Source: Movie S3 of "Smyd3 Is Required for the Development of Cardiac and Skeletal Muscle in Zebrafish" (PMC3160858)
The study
The authors inject antisense morpholino oligonucleotides into the yolk of 1- to 2-cell zebrafish eggs to lower Smyd3, a histone H3 lysine 4 methyltransferase, and examine how the embryos develop, with attention to the heart and trunk.

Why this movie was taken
It is one of three heartbeat movies at 48 hours post-fertilisation (hpf), the stage at which the paper says cardiac looping is complete. This one is a Smyd3 morphant, meaning an embryo injected with Smyd3-MO, which targets the region around the start codon; the dose for this embryo is not given. The companion movies show an uninjected embryo and one injected with a five-base mismatch control morpholino. Single panel, one live embryo, apparently transmitted light, with no fluorescent marker described; the green-blue tint is not a reporter. Embryos were generally anaesthetised on ice for observation. The frame interval and total time are not stated and no clock is printed. The scale bar reads 100 pixel, so physical size is unknown.

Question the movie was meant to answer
What do the heart chambers look like in a Smyd3 morphant at 48 hpf, and is there a heartbeat?

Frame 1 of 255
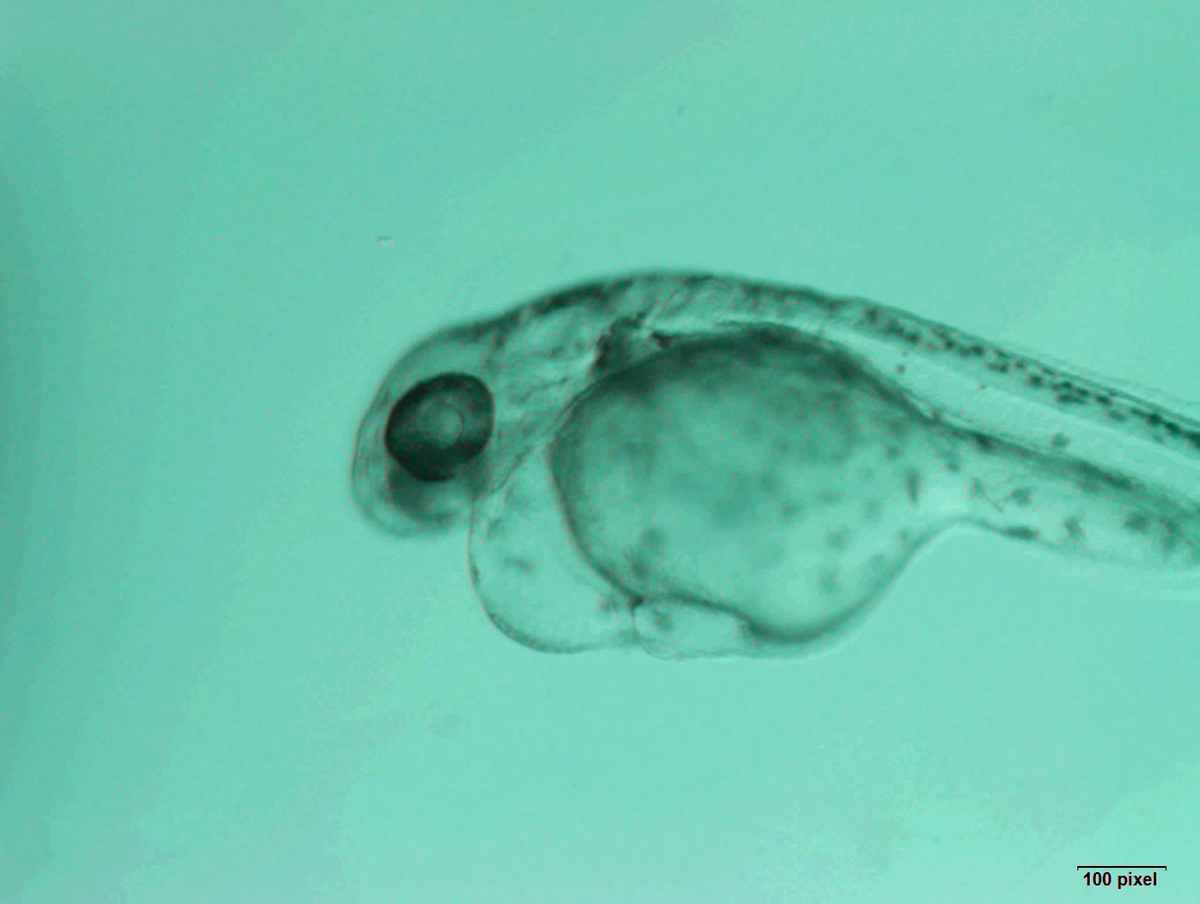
This zebrafish embryo has built most of its body plan, and the organ in question is its two-chambered heart. Blood normally returns over the yolk to the sinus venosus, passes through the thin-walled atrium and across the atrioventricular canal, and leaves through the thicker ventricle. By 48 hpf looping should have set the chambers side by side in a snug pericardial sac. Smyd3 deposits methyl marks on H3K4, generally linked to active transcription, so the morpholino asks whether heart-building depends on it; the movie asks what the chambers look like and whether they beat.

Development has clearly not stopped: the retina is pigmented around a formed lens, and melanophores line the back and dot the yolk. The pericardial cavity, however, is ballooned with clear fluid between head and yolk, and a further clear pocket lies under the yolk. Such oedema usually accompanies poor cardiac output or faulty fluid balance, but it is not specific to Smyd3 and can also follow morpholino toxicity. The best candidate for the heart is a faint, thin wall running close along the front of the yolk, as a narrow, stretched tube would; I cannot distinguish two compact, looped chambers. A single frame cannot show beating, so contraction remains open.

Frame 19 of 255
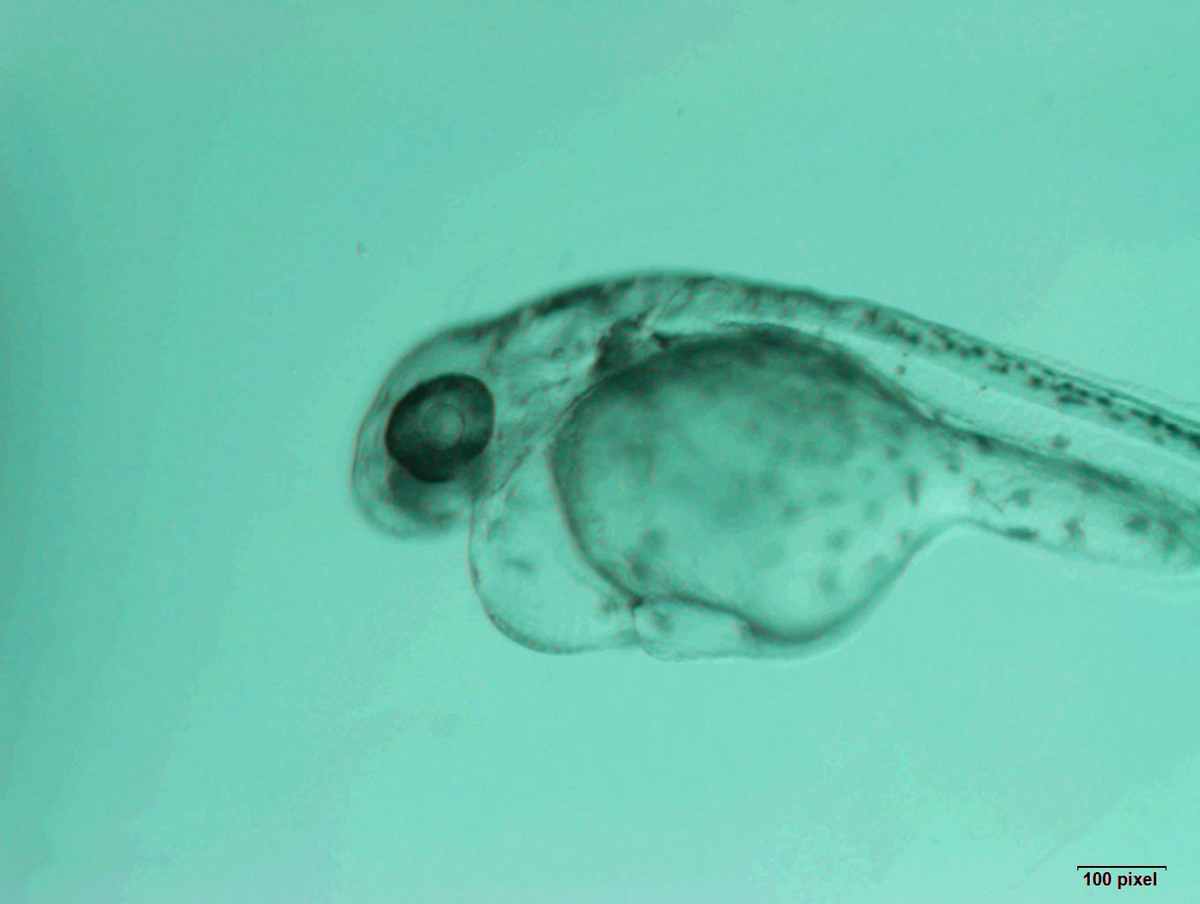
The morphant heart is beating. Its outer wall, a faint border that runs along the front of the yolk inside the pericardial sac, is drawn toward the yolk within the first few frames and lies closest at about frames 5-8. It then eases outward and stands clear of the yolk again by frame 19. A rapid pull inward followed by a slower return is what muscle shortening and passive refilling should look like. The head and trunk shift only slightly and out of step with this, so body movement does not explain it.

The movement begins at the ventral rear corner of the sac, where the venous inflow should lie, and reaches the head end of the tube a few frames later, as expected if the pacemaker sits at the venous pole. The dark patch in that corner hardly changes in darkness and is probably a pigment cell. So some heart muscle has assembled working sarcomeres and can be excited. Whether it moves blood is a separate question, because I cannot follow blood cells.

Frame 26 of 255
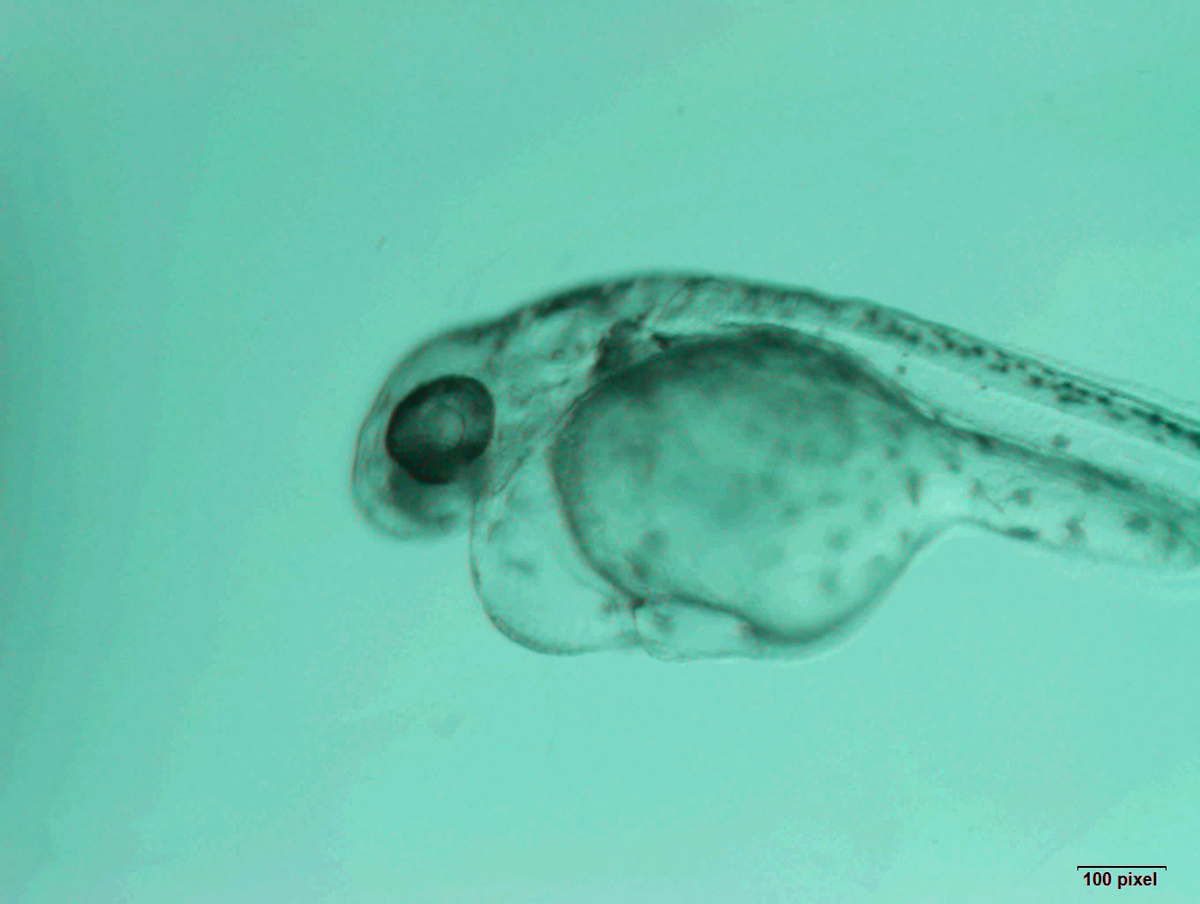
The morphant heart is in the relaxed, filled part of its cycle. The outer wall along the front of the yolk stands at about its greatest distance from the yolk, which is why that faint border is easiest to see near the end of this stretch. With the wall clear of the dark yolk edge, the heart shows as a narrow, elongated tube lying against the yolk, rather than as two rounded chambers.

The patch at the ventral rear corner of the sac stays equally dark, as a pigment cell would. The pause here is therefore diastole between beats, not arrest: the wall had already gone in and come back, and a heart paced regularly from the venous end should now be close to firing again. The sac remains distended, as expected of fluid that builds up over hours.

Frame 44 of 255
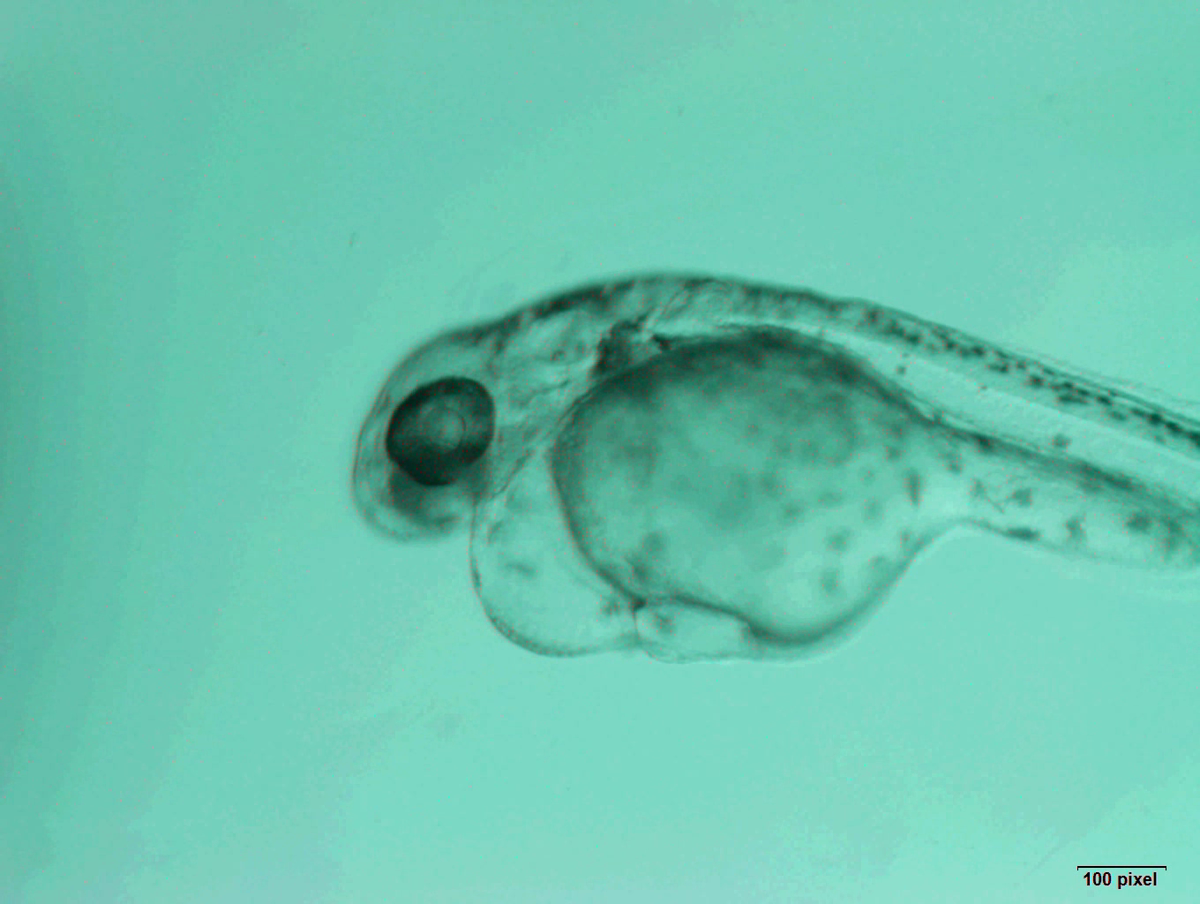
The morphant heart beats a second time. The tube's outer wall stands clear of the yolk until about frame 28, snaps toward it over the next few frames, and lies closest at about frames 31-33. It then moves out again and is nearly back to its filled position by frame 44. The visible gap between outer wall and yolk narrows by roughly a quarter to a third at the middle of the tube, so the shortening is substantial for such a thin heart. Contraction takes a few frames and refilling about a dozen, the asymmetry expected of active squeezing followed by slow filling.

The wall near the venous end moves first, then the middle of the tube, then the tissue nearest the head. Activation therefore probably spreads from the venous pole toward the arterial pole, although I see no constriction to mark an atrioventricular canal. The projected narrowing is not a stroke volume, and blood flow cannot be judged at this resolution.

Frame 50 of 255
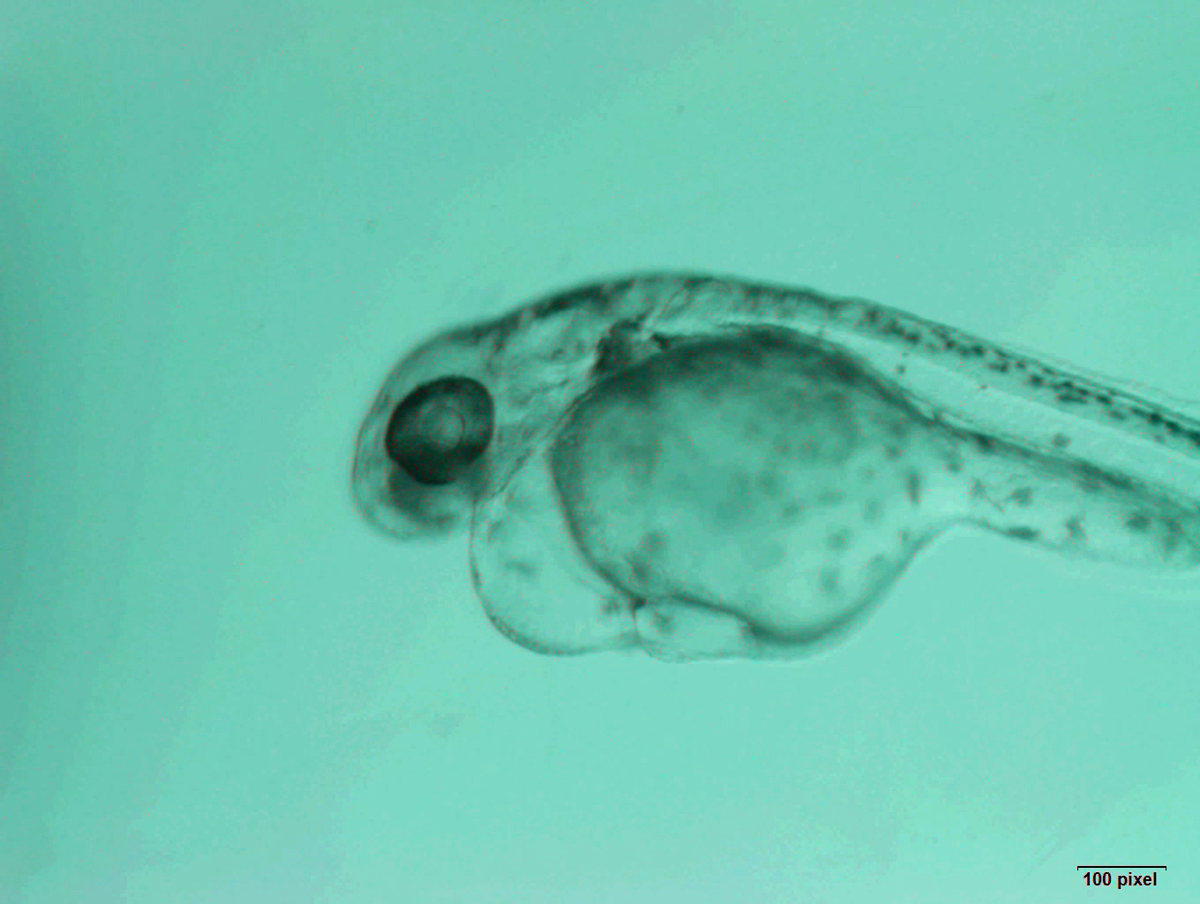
The morphant heart rests between beats. Its outer wall stays out from the yolk, in the filled position, for the whole of this short stretch, and the pericardial sac and the pocket under the yolk hold their shape. The absence of contraction here is diastole: the last beat ended only shortly before, and the stretch is much shorter than one cycle.

The long relaxed phase gives venous blood time to enter, if there is blood to return. In a stretched tube sitting in an oversized sac, filling may still be poor, because a heart that is held taut cannot widen far. I cannot see blood cells entering, so filling is inferred from the outward position of the wall rather than observed.

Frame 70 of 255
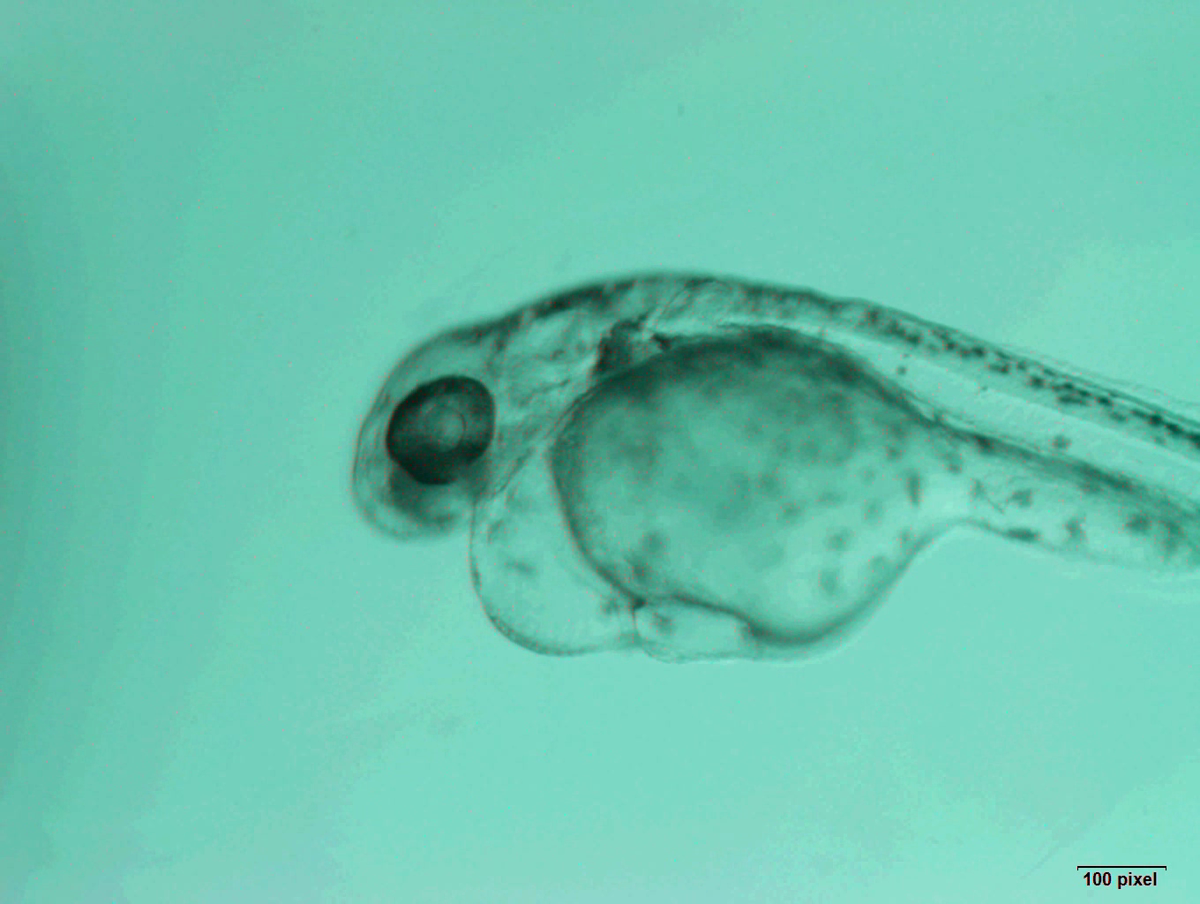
The morphant heart completes a third beat. The outer wall is pulled toward the yolk at about frames 53-58, then spreads outward and is back in its filled position by about frame 70. The middle of this contraction comes about 26 frames after that of the second beat, which in turn came about 25 after the first, so the pacemaker is firing regularly.

The beat also tugs on its surroundings. The underside of the yolk behind the venous end shifts inward slightly as the heart contracts and returns as it refills, so the heart is mechanically tied to the yolk at its inflow. In other work an unanaesthetised 48 hpf heart beats about 137 times a minute at 27 °C (PMC13262856). Without a frame interval I cannot convert the present rhythm to a rate, and chilling would slow it.

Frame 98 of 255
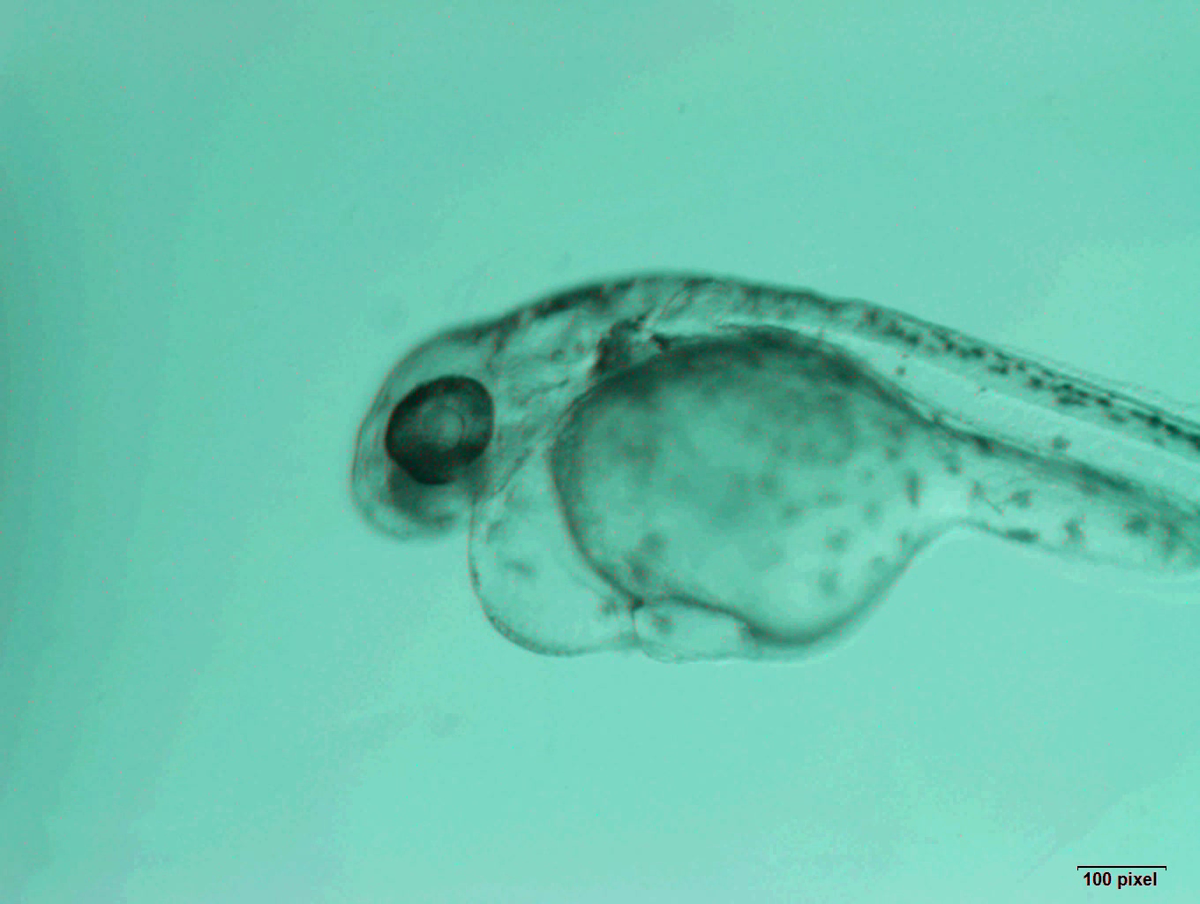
The morphant heart beats once more. The wall stays relaxed until about frame 78, is pulled toward the yolk by about frames 83-85, and is nearly refilled by frame 98. The beat resembles those before it in depth and keeps the same spacing of about 26-27 frames, so neither the excitation nor the strength of contraction is visibly failing.

The wall at the venous end again leads and the tissue nearest the head follows. That order argues for a wave conducted along the tube, and against isolated twitching of a few cells. In other work, loss of the related enzyme Smyd1 abolishes the zebrafish heartbeat (PMC8157265), whereas heart muscle in this Smyd3 morphant still contracts. Knockdown is partial, however, so the movie cannot say that Smyd3 is dispensable for contraction.

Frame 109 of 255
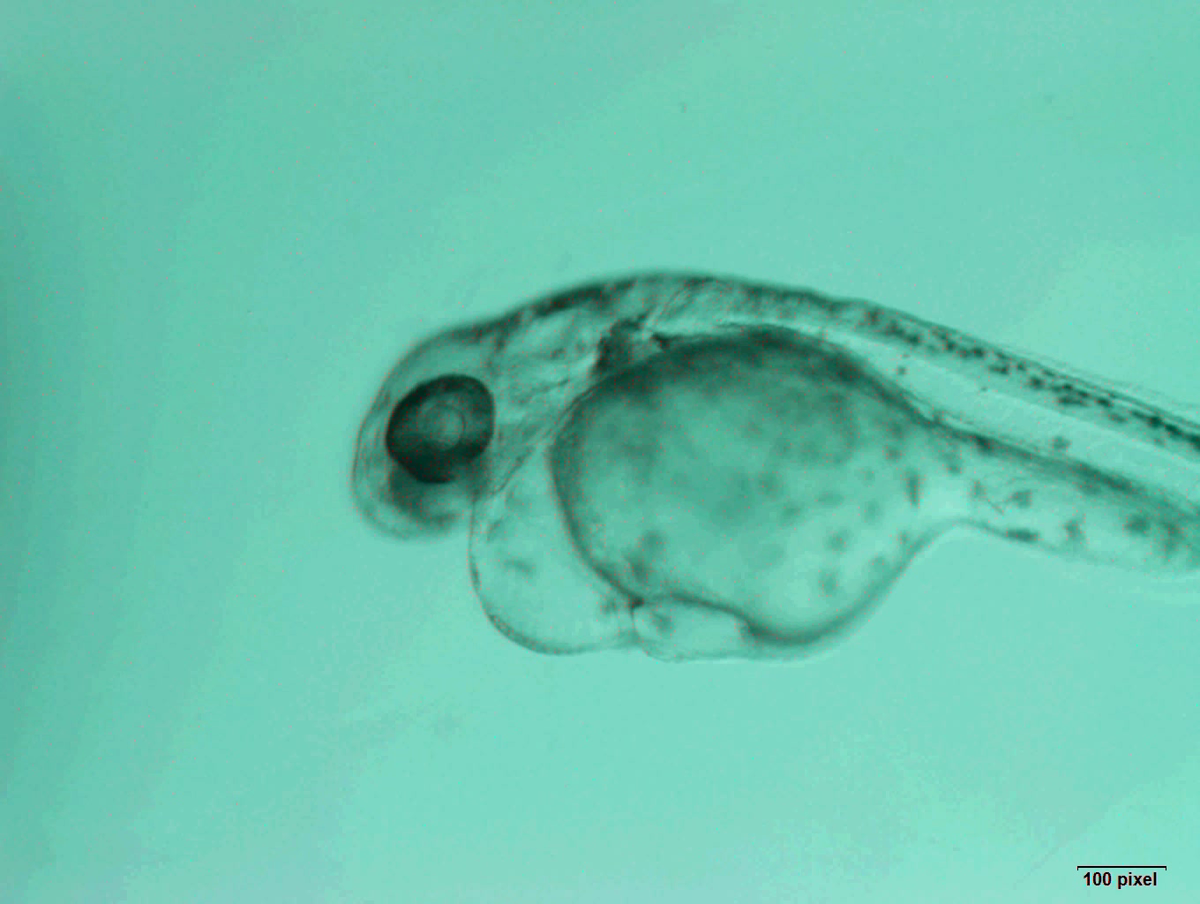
The morphant heart goes from rest into its fifth contraction. For the first several frames the outer wall stands clear of the yolk. Then the venous end moves first, at about frames 105-107, and by frame 109 the middle of the tube is being drawn toward the yolk, with the tissue nearest the head still to move fully. This stretch therefore ends in mid-systole.

The border seems to fade because the wall is approaching the dark edge of the yolk as the tube narrows. The patch at the ventral rear corner is nudged slightly but does not darken or bunch in any consistent way, so it is probably a pigment cell carried by the tissue, not the contracting chamber itself. The wall that does move may be mostly atrium, since it lies next to the inflow, but I cannot separate atrium from ventricle.

